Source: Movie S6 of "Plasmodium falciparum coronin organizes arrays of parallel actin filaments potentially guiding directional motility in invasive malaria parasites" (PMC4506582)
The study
The authors ask whether the N-terminal beta-propeller domain of the malaria parasite's coronin (PfCor-N) binds and organises actin filaments in vitro, and where coronin sits in the parasite.

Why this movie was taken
It is a comparison for the PfCor-N movies, using fimbrin, a known actin-bundling protein, instead of coronin. There are no cells: purified rabbit skeletal muscle actin, partly labelled with Oregon Green (33% in the methods), polymerises in a flow chamber with fimbrin (100 nM in the matching figure). Single-panel greyscale TIRF microscopy; brightness reports labelled actin near the glass, and fimbrin is not labelled. Filaments elongate mainly at their barbed ends. The printed clock runs from 0 to 195 s; the methods give one image every 15 s, but about 40 frames over this time suggests about 5 s. The bar has no printed length; the related figure uses 15 µm, but it is unsure that this applies here.

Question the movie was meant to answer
How do actin filaments grow and become arranged relative to one another when fimbrin is present, and in which directions do their ends elongate?

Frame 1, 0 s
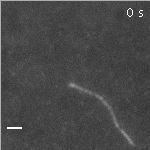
Purified rabbit muscle actin is polymerising here without any cell: ATP-bound monomers add to filament ends, much faster at the barbed than at the pointed end, so each filament has a direction of growth. Fimbrin carries two actin-binding domains close together, which lets one molecule clamp two filaments side by side. In other in vitro work fimbrins form tight bundles whose filaments can lie parallel or antiparallel, so the direction in which paired ends elongate should reveal their relative polarity. That makes this a reference for judging whether PfCor-N organises filaments in its own way.

At clock zero, one continuous actin structure lies close to the glass with both ends apparently in view, so nucleation and considerable elongation came before the recording. Its gentle S-shaped bend is compatible with a flexible filament, perhaps held at points along its length, but does not rule out a thin bundle. The end nearer the middle of the field is somewhat brighter, which could mean a short overlap with a second filament, uneven labelling, or actin sitting closer to the surface. Fimbrin is unlabelled, so its binding must be inferred. One frame cannot tell which end is barbed; growth will have to show that.

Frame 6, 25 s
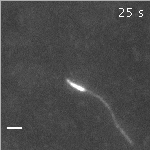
Additional actin is assembling against one end of the existing structure, probably as a bundle clamped by fimbrin. The bright spot at that end intensifies by 10 s, then lengthens into a dense rod: one front runs back along the older filament while the outer tip advances past its original position, at roughly similar speeds. Two fast fronts heading opposite ways are what barbed ends facing both directions would produce, so antiparallel filaments are a reasonable guess. A bundle from solution zippering down onto the glass could look similar. The rod far outshines its neighbour, suggesting several filaments rather than one simple pair, although the display saturates.

The far end barely moves, so it may be the older filament's pointed end, placing its barbed end at the rod. The overlap considered earlier for the brighter end now looks more likely. The older filament dims without shortening, so it is not depolymerising from its free end. Much of the loss comes in one step between 10 and 15 s, so besides photobleaching it may have risen slightly from the glass, or a thin bundle may have lost a filament.

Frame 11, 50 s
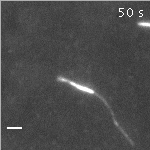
Actin keeps elongating from both ends of the bundle, but the two fronts differ in filament number. The dense rod lengthens only along the older filament, while its outer boundary stays nearly fixed and a thinner, dimmer extension grows beyond it at a similar rate. The simplest reading is antiparallel: filaments with barbed ends advancing inward along the older filament, their pointed ends probably at the fixed boundary, and fewer growing outward, perhaps including the older filament itself. The extension is still at least twice as bright as the older filament was at the start, so it probably holds more than one filament. Fimbrin is presumably clamping them. The steady advance weakens zippering from solution.

The outer extension swings, so its tip is probably not anchored, and the older filament's far end still barely moves. A small spot appears abruptly on that filament at 30 s and fades slowly in place, possibly a captured short filament or a surface contact.

At 45–50 s, a second dense structure enters and reorients far too quickly for polymerisation, so it is probably a preformed bundle drifting in.

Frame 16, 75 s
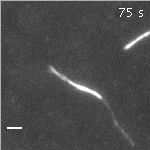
Actin keeps elongating from both ends of the bundle, the inner front at about three-quarters of the outer tip's rate, which strengthens the antiparallel reading: filaments with barbed ends facing opposite ways are probably clamped together by fimbrin. The inner front advances along the older filament and now follows its bend, so that filament seems to guide the growing bundle. The outer extension holds a steady brightness as it lengthens, well above that of the older filament even before it faded, so bleaching does not explain the difference and several filaments are probably present. Its bending and swinging suggest weak anchoring, whereas the older filament's far end remains almost stationary, as expected for a pointed end.

The second structure briefly shows both ends at 55 s, confirming a finite, preformed bundle. It rotates again by 60 s, then largely holds its orientation from 65 s, probably through surface contact. Its visible end then creeps forward at about the speed of the other fronts. By 75 s the visible stretch alone is slightly longer than the whole bundle appeared at 55 s, which favours elongation, although lengthwise sliding could still add to the movement.

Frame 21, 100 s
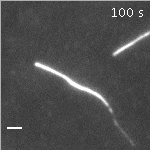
Actin abruptly gains brightness at both ends of the first bundle. The outer extension keeps one dimmer level through 95 s while it swings, with a blurred, briefly forked tip at 85 s that could be motion or splayed filaments. By 100 s it lies in a new direction and is at least 1.7 times brighter along its whole length. On the other side, a bright patch appears by 95 s well ahead of the inner front, about four times the front's usual advance in 5 s. Polymerisation at the tips could not do either. The middle of the rod does not brighten, so perhaps both overhanging ends dropped deeper into the TIRF illumination; alternatively, further filaments zippered on, as the sudden change between two steady levels would also allow.

Until then both ends elongate steadily, the inner front somewhat more slowly, which keeps the antiparallel reading plausible. The older filament's far end stays put. The second bundle's visible stretch is now about half as long again as the whole bundle was at 55 s, so it must have grown; sliding alone cannot explain it.

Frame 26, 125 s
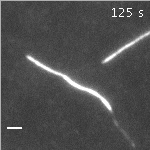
Actin elongation now differs between the bundle's two ends. The inner front fills the gap to the bright patch ahead of it by 105 s, but the leading edge stays where that patch first appeared at 95 s and hardly advances through 125 s. Behind it the bundle thickens into a blunt end from about 110 s. Trailing filaments probably caught up with leading barbed ends that had stalled, perhaps at an obstacle or contact on the glass. Growth continuing up out of the TIRF illumination could look the same. Monomer shortage is unlikely, because the outer extension and the second bundle keep lengthening. The antiparallel reading of the earlier growth stands.

The outer extension stays bright but still sways, bending near its junction with the thicker dense rod, so it is close to the glass but not firmly attached. Its unchanged brightness while swaying suits added filaments at least as well as a drop in height. From about 115 s the thick part also begins to extend outward along it, perhaps as trailing filaments grow that way too. The older filament's far end remains stationary, as expected for a pointed end.

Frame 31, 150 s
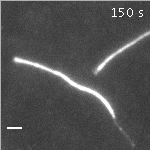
Actin is elongating again at the inner front, which creeps along the older filament from 130 s onward, so the pause was temporary and the bundle's barbed ends there were not permanently capped. This advance is about three-quarters that of the outer tip, perhaps because of obstruction, or because some growth rises out of the TIRF illumination. With both ends still extending, the antiparallel reading holds.

The shoulder between the dense rod and the outer extension keeps moving outward at about the pace of the other fronts, while the rod's inner bends keep their place. That steady speed favours trailing filaments with outward-facing barbed ends growing along the extension; fimbrin zippering filaments together is less likely to be so even.

The second bundle lengthens slightly faster than the outer tip, consistent with growth. Its bending end dims at the very tip by 150 s, probably lifting from the glass or carrying fewer leading filaments. The older filament's far end stays put. The small spot present on it since 30 s has nearly faded away, and a new one appears abruptly at 150 s nearer the far end, so such spots are probably brief captures or contacts.

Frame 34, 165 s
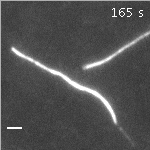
Actin keeps elongating at both ends of the bundle, with the inner front at about four-fifths of the outer tip's rate, so the earlier pause has left no lasting block. Monomer supply is evidently still adequate, and two comparable opposing fronts still fit fimbrin-clamped antiparallel filaments. Uneven patches along the outer extension keep roughly their distance from the rod while the tip moves away, which favours subunit addition at the tip over the whole bundle sliding.

The outer extension swings about its junction by 155 s while the rod keeps its bends, so the rod remains better anchored or stiffer. The second bundle reverses its curve by 160 s, as expected of a free end bent by thermal motion or flow, and still lengthens at a similar rate. It has not yet met the first bundle.

The inner front passes the place of the first small spot without slowing, so that spot was no obstacle. Its leading end points slightly off the older filament's line, and the newer spot lies just ahead. The older filament's far end stays put, and its fading has largely levelled off.

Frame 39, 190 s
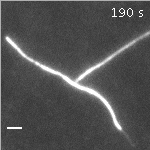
Actin elongation has brought the second bundle's free end to the side of the first. Its tip swings toward the first bundle between 170 and 175 s, keeps extending, and reaches it by 190 s. Fimbrin could clamp filaments there, but the bundles meet at a steep angle of roughly 65–70°, whereas its known bundling is side by side. There is no zippering yet, and the first bundle does not bend, so this may be only a touch or an overlap at different heights.

The first bundle still grows at both ends. The inner front advances steadily at about four-fifths of the outer tip's rate. Having pointed slightly off the older filament's line, its end bends back onto that line from 175 s, which supports guidance by the filament. It runs over the newer small spot by about 180–185 s without slowing, so that spot, whether a captured filament or a surface contact, does not block barbed-end growth. The outer tip bends as it lengthens, while a thin patch behind it stays near its place, again favouring addition at the tip over sliding. The older filament's far end remains stationary.

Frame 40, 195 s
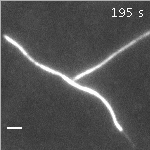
The second bundle is not firmly joined to the first. Its tip shifts along the first bundle's side toward the outer extension, by about as much as the outer tip grows in the same 5 s. The meeting angle opens slightly toward side-by-side, but no stretch has zippered. The tip has probably kept growing and been deflected, or has swung by thermal motion. This weakens fimbrin clamping there, although a weak, short-lived bond or a crossing at different heights remains possible.

Actin still elongates at both ends of the first bundle. The outer tip advances roughly twice as far as the inner front in this one step, too short a time to show a real slowing. The inner front is now beyond both small spots that had marked the older filament, so neither blocked it. The older filament's far end stays put.

Over the whole recording, sustained growth in opposite directions from one bundle supports fimbrin holding antiparallel filaments. That polarity, like fimbrin itself, is inferred, because individual filaments and their barbed ends are not resolved.

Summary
Purified actin monomers add to filament ends, fastest at barbed ends, while unlabelled fimbrin presumably clamps filaments side by side. At 0 s one dim actin structure, probably a single filament or thin bundle, lies near the glass. By 25 s a much brighter, multi-filament bundle has appeared on one of its ends. From then until 195 s the bundle elongates both ways: an inner front follows the older filament around its bend, and an outer tip grows steadily into free space. At 95–100 s a patch appears ahead of the inner front and the whole outer extension brightens at least 1.7-fold, either because both ends dropped closer to the glass or because more filaments joined. The inner leading edge then holds still until about 125 s and resumes; from 50 to 195 s it covers roughly 70% of the outer tip's distance. From about 115 s a thicker second front also advances outward along the extension. The older filament's far end barely moves, as expected of a pointed end. A preformed second bundle drifts in at 45–50 s, extends at about the outer tip's rate, and meets the first bundle by 190 s without zippering onto it.

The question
The movie answers this partly. Actin grows as compact bundles rather than separate filaments, and one bundle elongates at both ends (compare 50, 125, 165 and 195 s). Since fast growth marks barbed ends, the simplest reading is that fimbrin holds antiparallel filaments. The older filament's stationary end fits a slow pointed end. The second bundle has one visible advancing end and becomes over three times longer than it was at 55 s, so it grows rather than slides, but its other end is out of view and its polarity is unknown. Single filaments and barbed ends are not resolved and fimbrin is invisible, so both the arrangement and fimbrin's role are inferred. The study's separate actin-alone movie mostly shows thin filaments that cross and overlap without forming such a dense two-ended rod, which supports a role for fimbrin. Its other fimbrin movie shows two bundles growing the same way and joining side by side, so fimbrin does not impose one polarity; T-plastin, a fimbrin relative, likewise bridges filaments in both orientations (PMC9478642).

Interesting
1. A patch leaps ahead of the inner front at 95 s, and the leading edge then stays there until about 125 s while the outer tip keeps growing. Leading filaments may have dropped onto the glass and met a temporary obstacle, or grown out of the TIRF illumination. I am confident of the leap and pause, not their cause. Sparse two-colour labelling with a second imaging depth would separate these.

2. The growing bundle follows the older filament's bend through 195 s, and its end returns to that line from 175 s after pointing slightly off it. The filament may act as a track to which fimbrin clamps new growth. I am fairly confident of the guidance, less of the mechanism. Labelled fimbrin should line the overlap, and a mutant with one actin-binding domain should lose guidance.

3. The second bundle meets the first at a steep angle, and its tip shifts along it by 195 s without zippering. In the other fimbrin movie, bundles growing side by side join within about 5 s, whereas bundles meeting steeply cross and keep growing for over two minutes. Fimbrin's closely spaced actin-binding domains may disfavour steep crossings, but the bundles here may lie at different heights, and contact lasts only seconds. My confidence is low to moderate. Recordings of crossings at varied angles, compared with a longer crosslinker such as alpha-actinin, would test it.

